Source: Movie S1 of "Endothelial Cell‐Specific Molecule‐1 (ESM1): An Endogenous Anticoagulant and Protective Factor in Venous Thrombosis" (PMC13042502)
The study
The authors ask what ESM1 (endocan), a proteoglycan secreted by endothelial cells, does in blood vessels and coagulation. They use patient samples, knockout zebrafish and mice, and biochemical assays. In zebrafish they made two CRISPR/Cas9 esm1 mutant alleles, ntu28 and ntu29.

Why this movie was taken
It belongs to a set of three movies (S1–S3) cited for the blood flow analysis. The printed label reads "Ctrl 48 hpf", so this is a control embryo at 48 hours post-fertilization; the other two movies are probably the two mutants, but their captions do not say. It is a single panel that looks like transmitted light, with no fluorescent marker evident. The paper measures flow in the cardinal (caudal) vein, by tracking red blood cells in a separate fluorescent line and by software that scores pixel changes in selected regions; whether this exact clip was measured is not stated. No structures are labelled in the frames. Frame interval, playback speed and scale are not given. The first frame is pale and blurred, possibly from video compression.

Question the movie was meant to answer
What does blood flow look like in a control embryo at this stage, as a reference for comparison with esm1 mutants?

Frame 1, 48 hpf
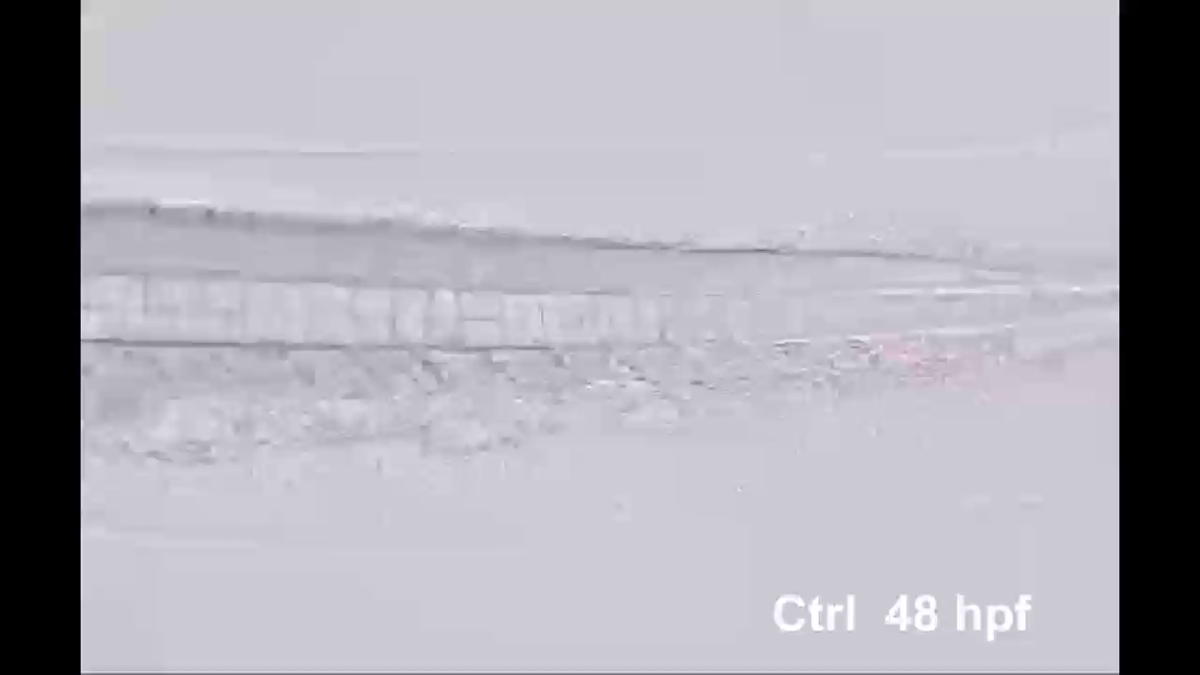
This is the tail of a control zebrafish embryo at two days, where blood leaving the trunk turns around and heads back to the heart. The notochord forms its stiff axis, recognizable by large vacuolated cells whose boundaries cross it like rungs; the neural tube and muscle lie dorsally, and thin fin fold flanks the body. From known anatomy, the caudal artery runs just beneath the notochord, carrying pulses of primitive red cells tailward. They turn near the tail end and return through the caudal vein, which at this age is still partly a plexus, enclosing the caudal haematopoietic tissue where blood stem cells settle and expand. The uneven, mottled tissue below the notochord fits that plexus and its surrounding cells.

Endothelial cells line these channels and are the source of secreted ESM1. This embryo supplies the reference flow for asking whether losing ESM1 slows or obstructs circulation, for instance through altered clotting or vessel structure.

For now, the axis looks straight and the notochord intact, with no obvious swelling or pooled blood. Whether blood is moving cannot be told from one still, and compression blur hides individual red cells, so flow, its pulsatility and vessel patency await later frames.

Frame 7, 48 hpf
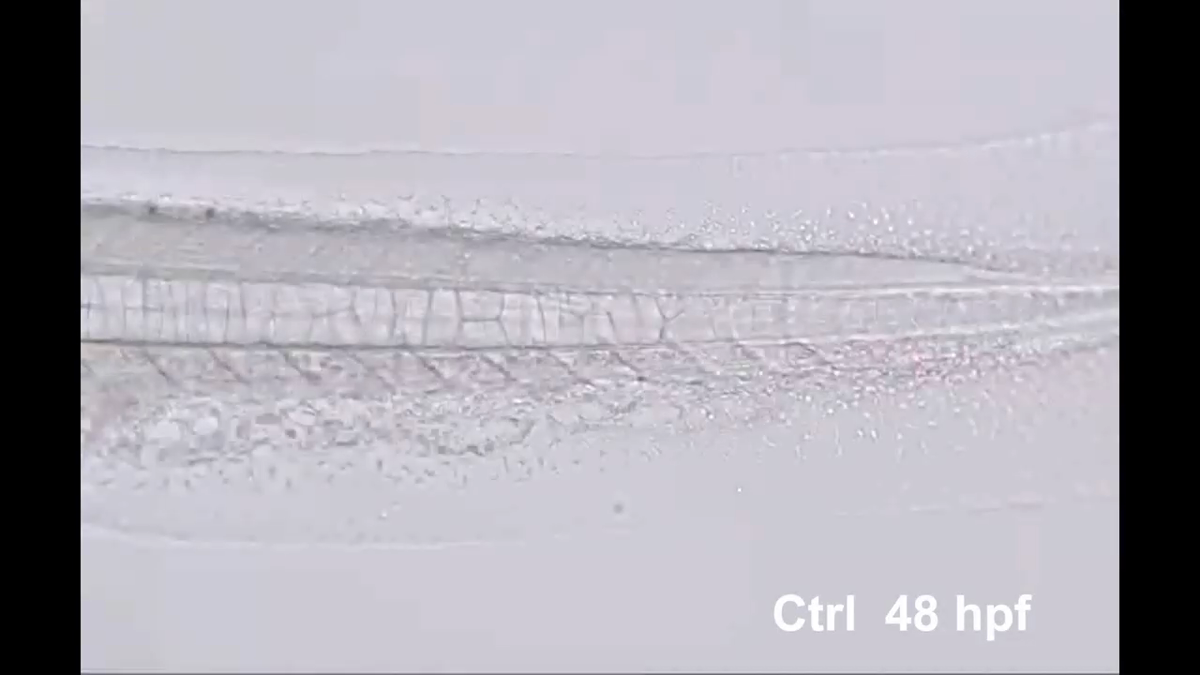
The tail keeps the same architecture over this interval. Most of the fine detail that appears is the video resolving rather than tissue changing, since the notochord and fin margins hold their positions.

The notochord's vacuolated cells now show their close packing. In other work, their internal pressure against a surrounding sheath stiffens the axis. Evenly spaced oblique lines below it are probably myosepta, the connective tissue boundaries between muscle segments, so muscle also overlies the ventral vessels and is not only dorsal, as my first note implied. Farther ventrally, rounded clear profiles among small granular cells fit the venous plexus and haematopoietic tissue, but I cannot tell lumens from large cells. Pigment is sparse for two days, possibly from chemical suppression, which would help expose the blood.

Red cells give their first sign of moving at the end. Just beneath the notochord the grain shifts tailward by about a quarter of a muscle segment in the last two frames while the notochord stays put, as arterial blood would. One step is thin evidence, but it fits flow better than sharpening does.

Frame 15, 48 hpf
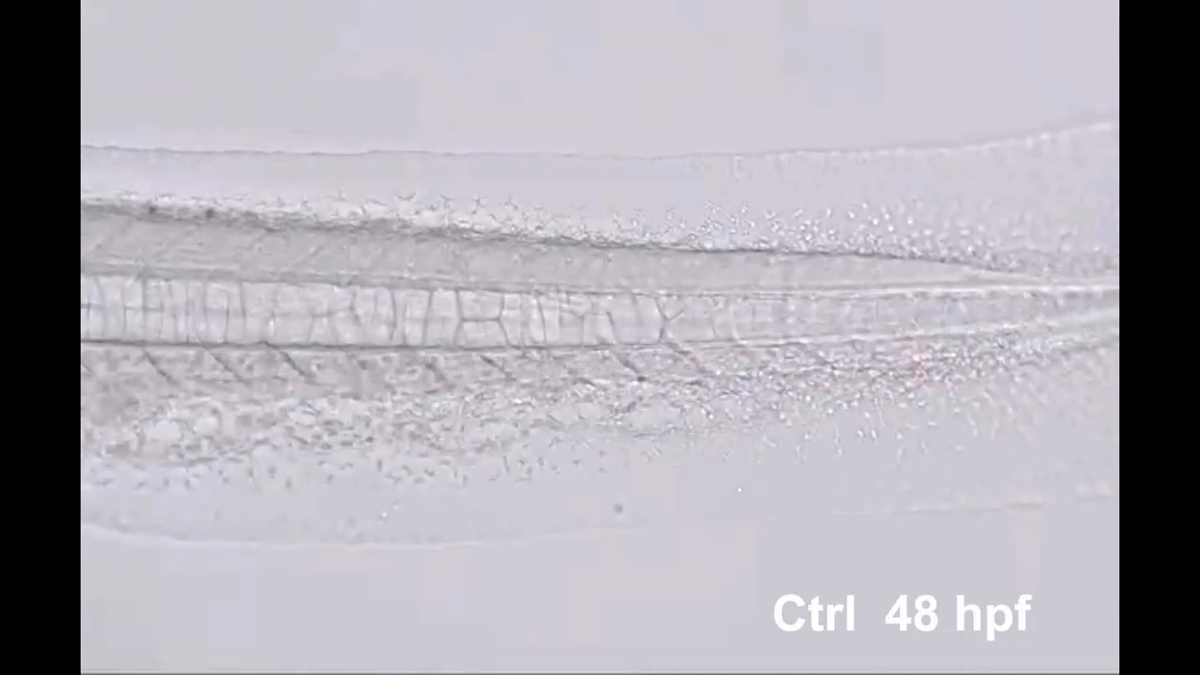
Blood is circulating through the tail loop. Just beneath the notochord, in the caudal artery, red cells move tailward, some steps carrying the pattern a tenth and others a third of a muscle segment in two frames. In the caudal vein farther ventral, the grain moves the opposite way, back toward the trunk. Notochord cells and fin mesenchyme stay put, so neither whole-embryo movement nor video sharpening could produce two opposed streams.

The plexus grain is therefore red cells in its channels. They pass around the rounded clear areas and do not enter them, so those areas are more likely tissue between channels than lumens.

The oblique myosepta in the dorsal muscle slant opposite to the ventral ones, as chevron-shaped segment boundaries do, and the artery shows through the ventral set. With half a beat or so in view, nothing can yet be said about the heart's rhythm.

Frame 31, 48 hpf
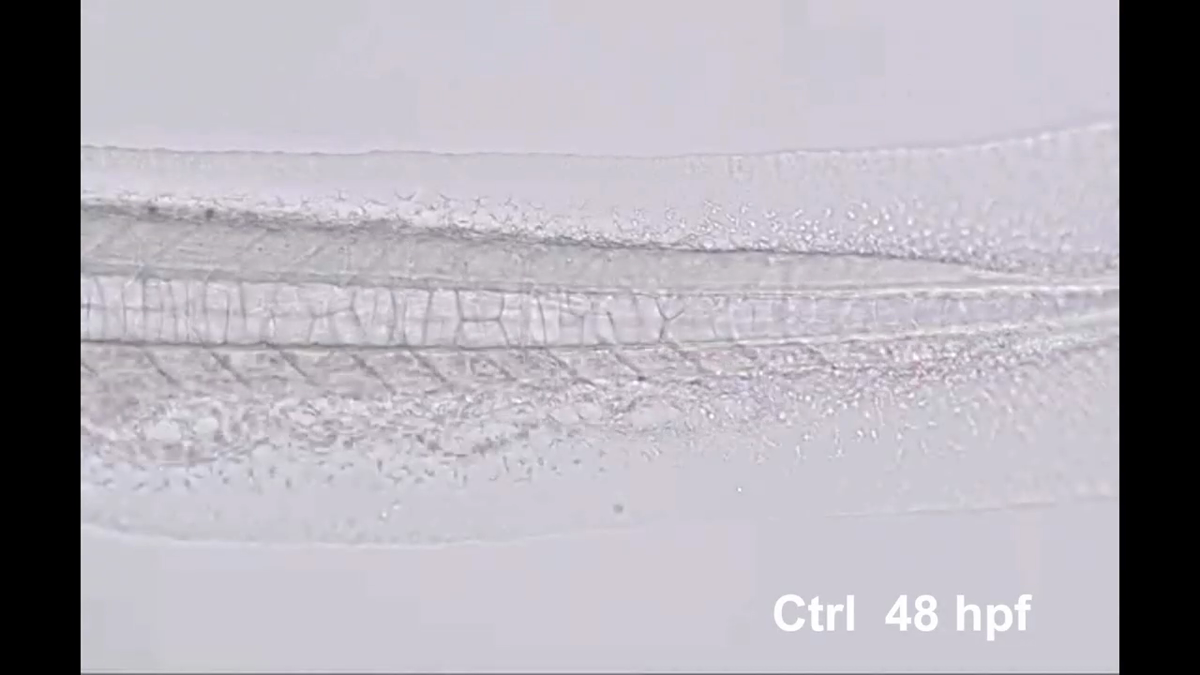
The heart drives red cells along the caudal artery unevenly. The arterial stream creeps tailward by about a tenth of a muscle segment in two frames midway through the interval, then surges several-fold faster, as it would between one contraction and the next. In the caudal vein the cells keep returning toward the trunk, with less change of pace than the artery.

In the middle of the plexus, the vein is split into two channels that pass on either side of an elongated clear area and rejoin trunkward of it. The dark oblique streak there is red cells passing along the ventral channel. The clear areas never fill with cells, so they are probably islands of tissue between channels.

Late in the interval a single red cell enters a much narrower side channel in the tissue between artery and vein. Blood also ascends in at least one intersegmental vessel, seen where it crosses the notochord. No stationary mass of cells builds up.

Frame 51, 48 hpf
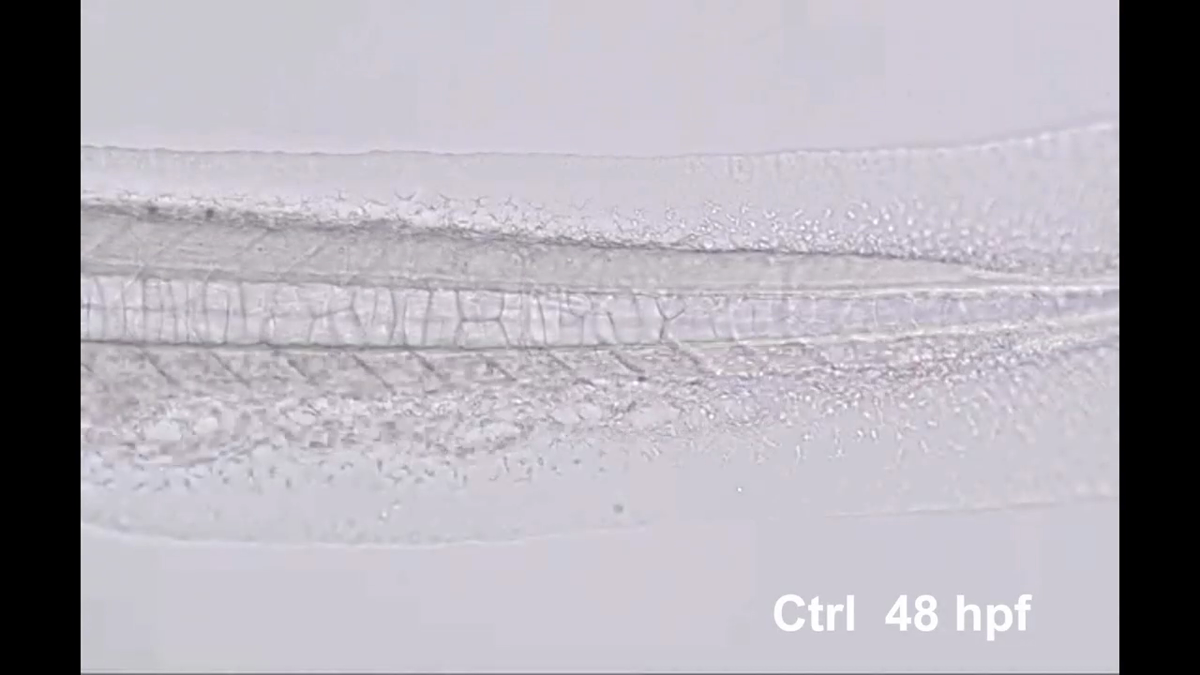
Circulation continues around the tail, with arterial cells running tailward and venous cells returning trunkward. Red cells in the artery alternate between short and long steps, several-fold apart, while the myosepta over the artery, the notochord cells and the fin mesenchyme hold their places.

A single red cell makes the calibre differences in this bed plain. It travels trunkward along the narrow side channel dorsal to the vein, taking about twenty frames to cover less than one muscle segment, whereas cells in the vein cover that distance in a few frames. A narrow path carries little of the blood and carries it slowly, because resistance rises steeply as a vessel narrows.

The middle streak breaks into scattered grains as cells in its ventral channel change spacing, and the channel itself stays perfused. No dark cluster stays and grows, as a lodged clot might, although one smaller than a red cell or two could escape notice here.

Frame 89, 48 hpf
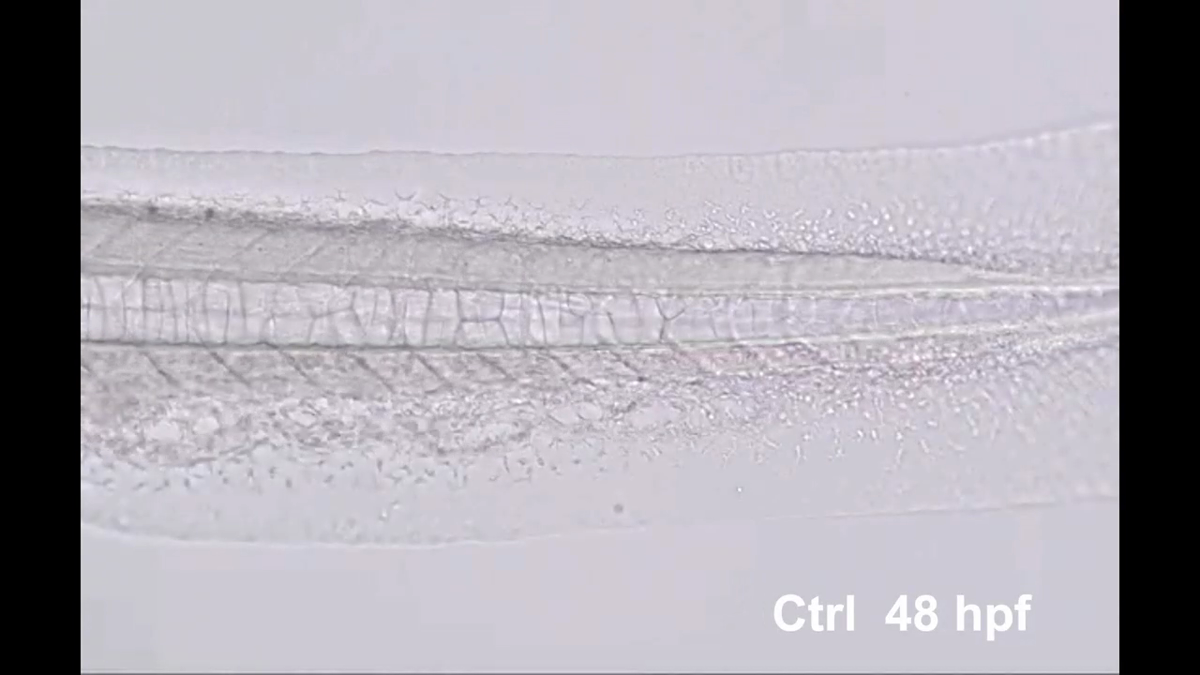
The arterial stream now shows a pulse. Red cells beneath the notochord slow and surge again about every fifteen frames, which over this interval makes two to three cycles, and this is probably the heartbeat. The video repeats and skips camera images unevenly, so single steps cannot be trusted. The artery nevertheless slows far below the vein's pace and then catches up with it, which uneven playback cannot cause, because it would change both alike.

Blood in the vein keeps returning trunkward. In its middle stretch the short oblique line is red cells filing through the channel ventral to the clear area, which stays supplied throughout. The cell in the narrow side channel leaves it early, apparently into the vein, and few others follow.

Blood also climbs dorsally through an intersegmental vessel between muscle segments. Notochord cells hold their pattern and no stationary mass forms, so the loop looks open.

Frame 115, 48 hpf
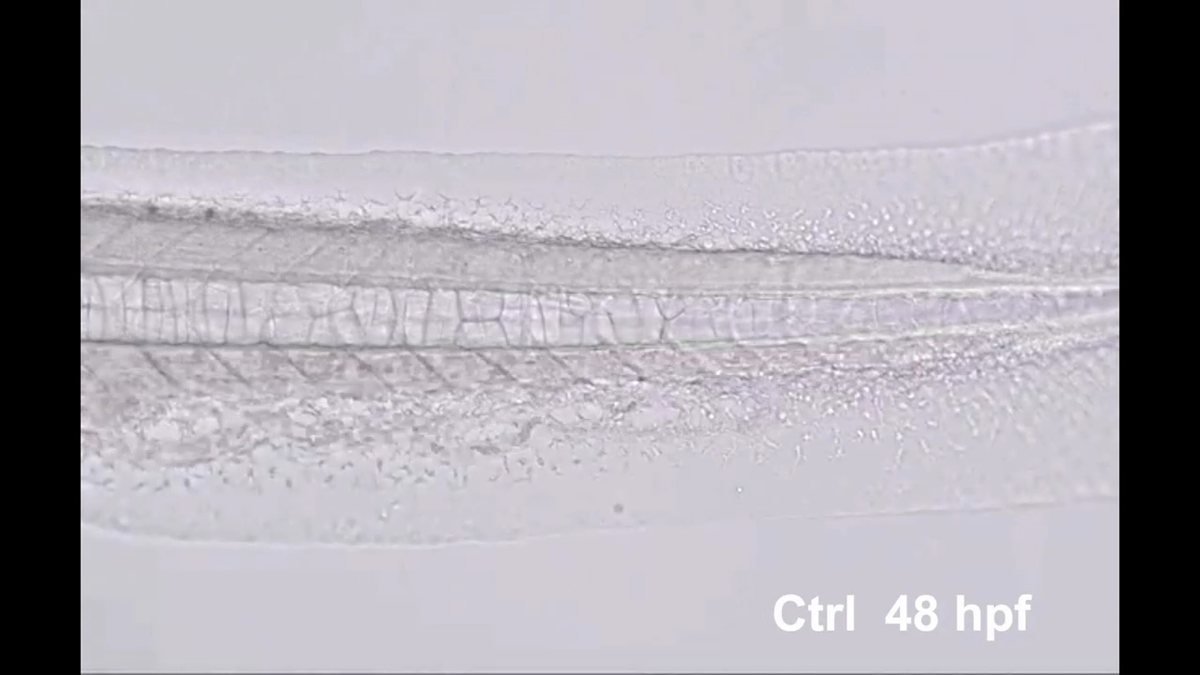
Blood keeps to the same loop, pulsing in the artery and returning more evenly through the vein. Over roughly two more cycles the arterial cells surge tailward and slow, while those in the plexus and vein move trunkward. In other work at this age, pulses are compact in the trunk artery and spread out in its vein [PMC8589177], which fits what the tail shows here.

The dark spots beneath the notochord come and go because cells pass in uneven groups. Their sharpness does not follow the beat, so I would read spotted and smoother states as passing clusters plus compression and not as heartbeat.

In the middle of the plexus, cells continue through both channels around the clear area, so the persistent oblique line there is not a row of stationary cells. The narrow side channel is nearly empty until one red cell enters it at the end. No dark mass grows, consistent with open vessels in this control.

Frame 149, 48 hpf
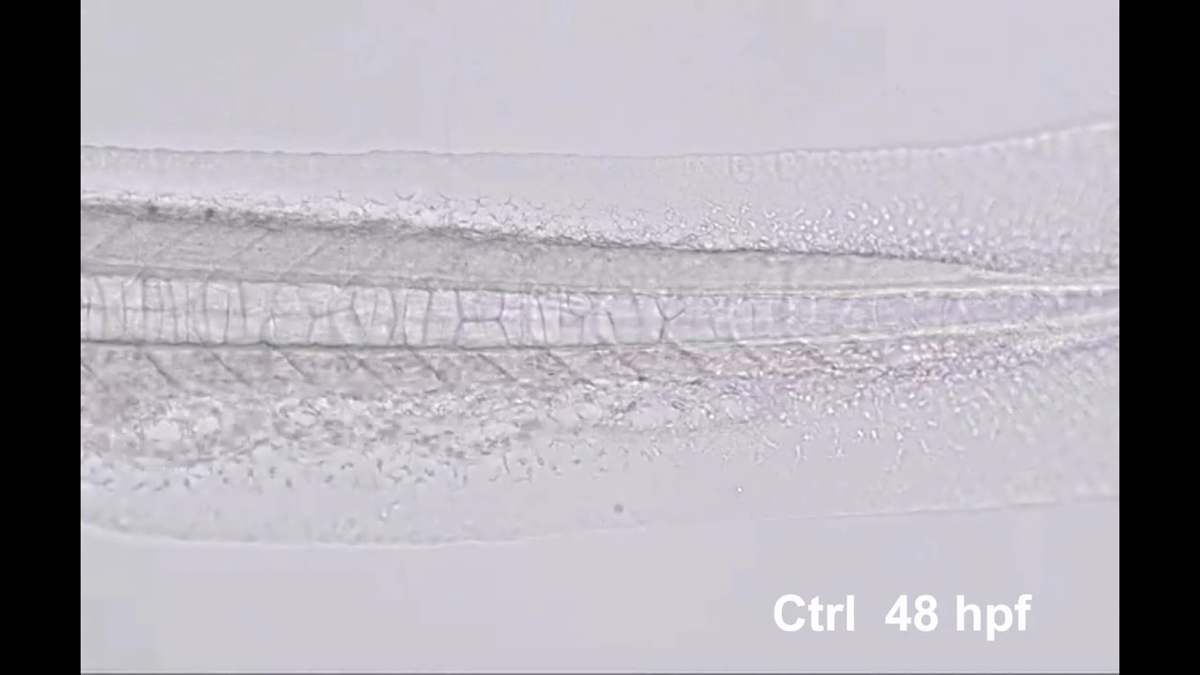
Blood circulates steadily, and a single red cell can again be followed. It crosses the narrow side channel trunkward early in the interval and is through most of it within about fifteen frames, roughly one heartbeat. Cells therefore reach this channel one at a time, while the vein just ventral to it carries a dense stream.

Arterial cells run tailward all the way toward the tail end, surging about twice over the interval. There the moving blood bends ventrally in a narrow hairpin with a small parallel branch and continues into the first venous channels, so the turn is open, although cells are too blurred there for me to trace one round it.

In the plexus, red cells pass on both sides of the middle clear area, and the oblique line breaks up as their spacing changes. Dark cells do not accumulate at the turn or elsewhere.

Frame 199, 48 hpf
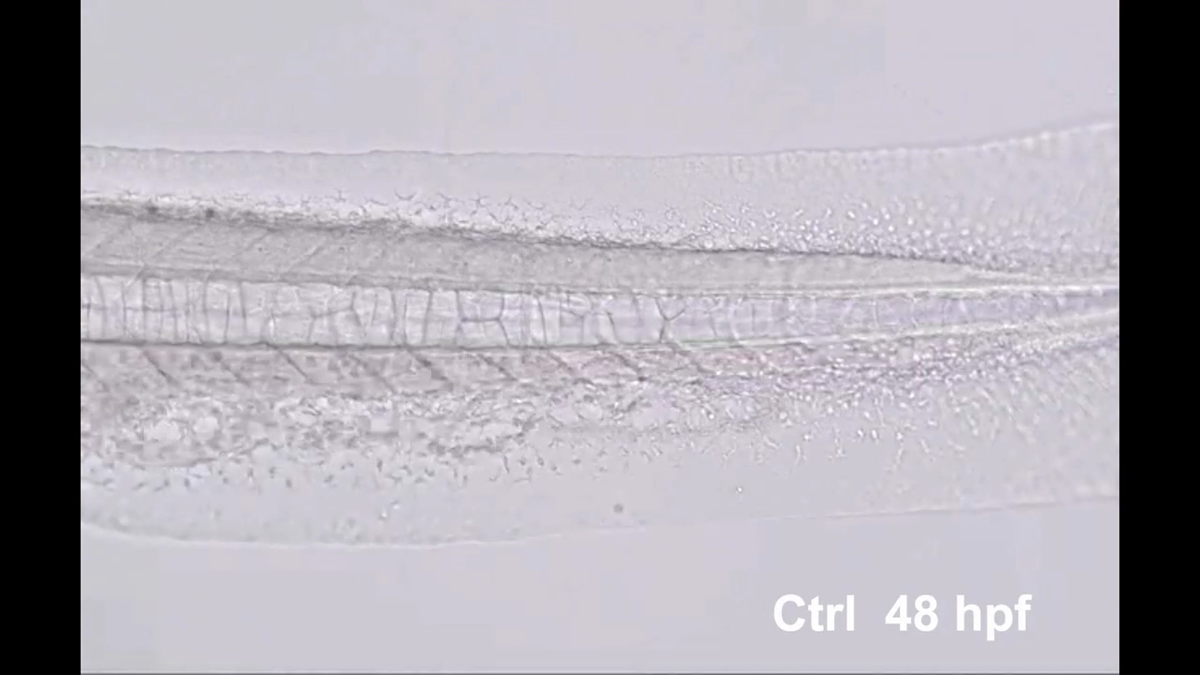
Circulation stays steady through about three arterial surges. Cells beneath the notochord move tailward and those in the vein return trunkward at a more even pace, roughly a quarter of a muscle segment for each camera image.

The dark line that curves along the ventral side of the middle clear area is the ventral of the two plexus channels there, filled by red cells moving trunkward. It re-forms in one place because the channel is fixed and the cells in it are not. By 48 hours, the most ventral venous branch is known to carry much of the returning blood, while redundant loops are later eliminated [PMC10706262].

Another red cell enters the narrow side channel, moves quickly at first, pauses near its trunkward end and then moves on. Such a pause, with release, shows that a cell can stop briefly in a tight passage without a clot forming. Nothing else stands still.

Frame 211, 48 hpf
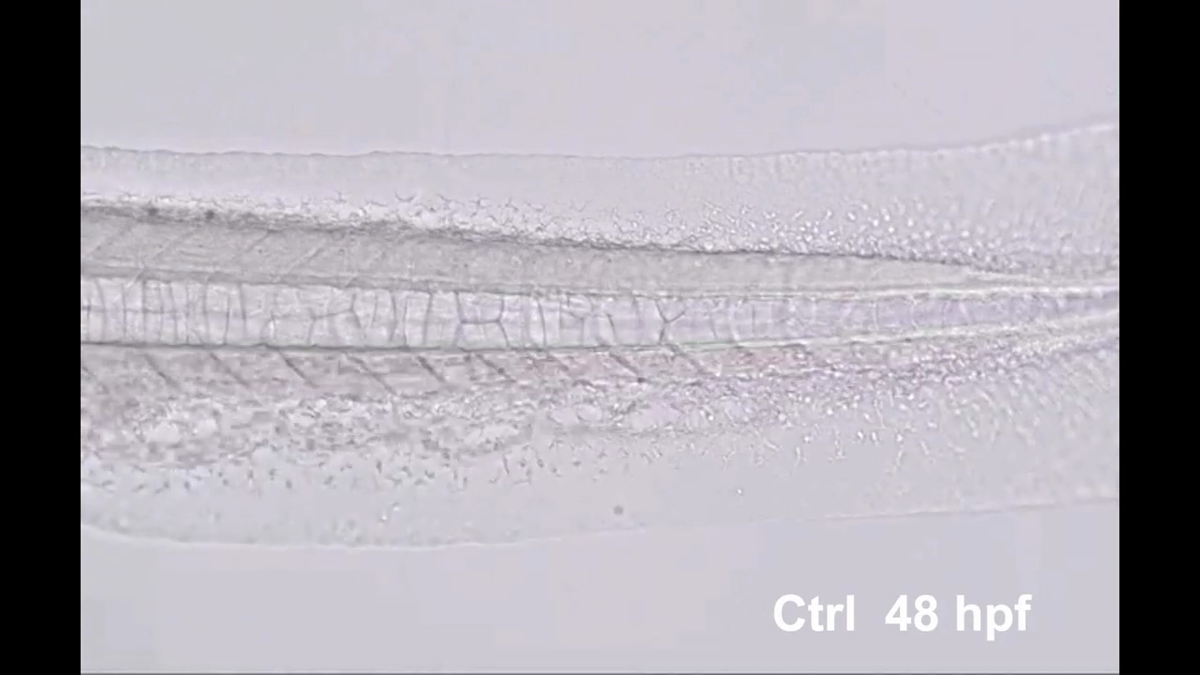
Blood keeps flowing through this short interval of less than one heartbeat. Arterial cells move tailward, and in the middle of the plexus cells stream trunkward along the channel ventral to the clear area, which makes the dark line there fragment and re-form. A fresh red cell also enters the narrow side channel.

At the last moment the whole embryo jolts ventrally by about two per cent of a muscle segment, with notochord, muscle and fin moving together. A muscle twitch is possible, but so uniform a shift also fits a knock to the dish. It explains why notochord boundaries and the tissue beneath them change in appearance at the same instant, so the smoother look there should not be read as a change in flow or as the artery's wall.

No dark mass persists, consistent with open vessels in this control.

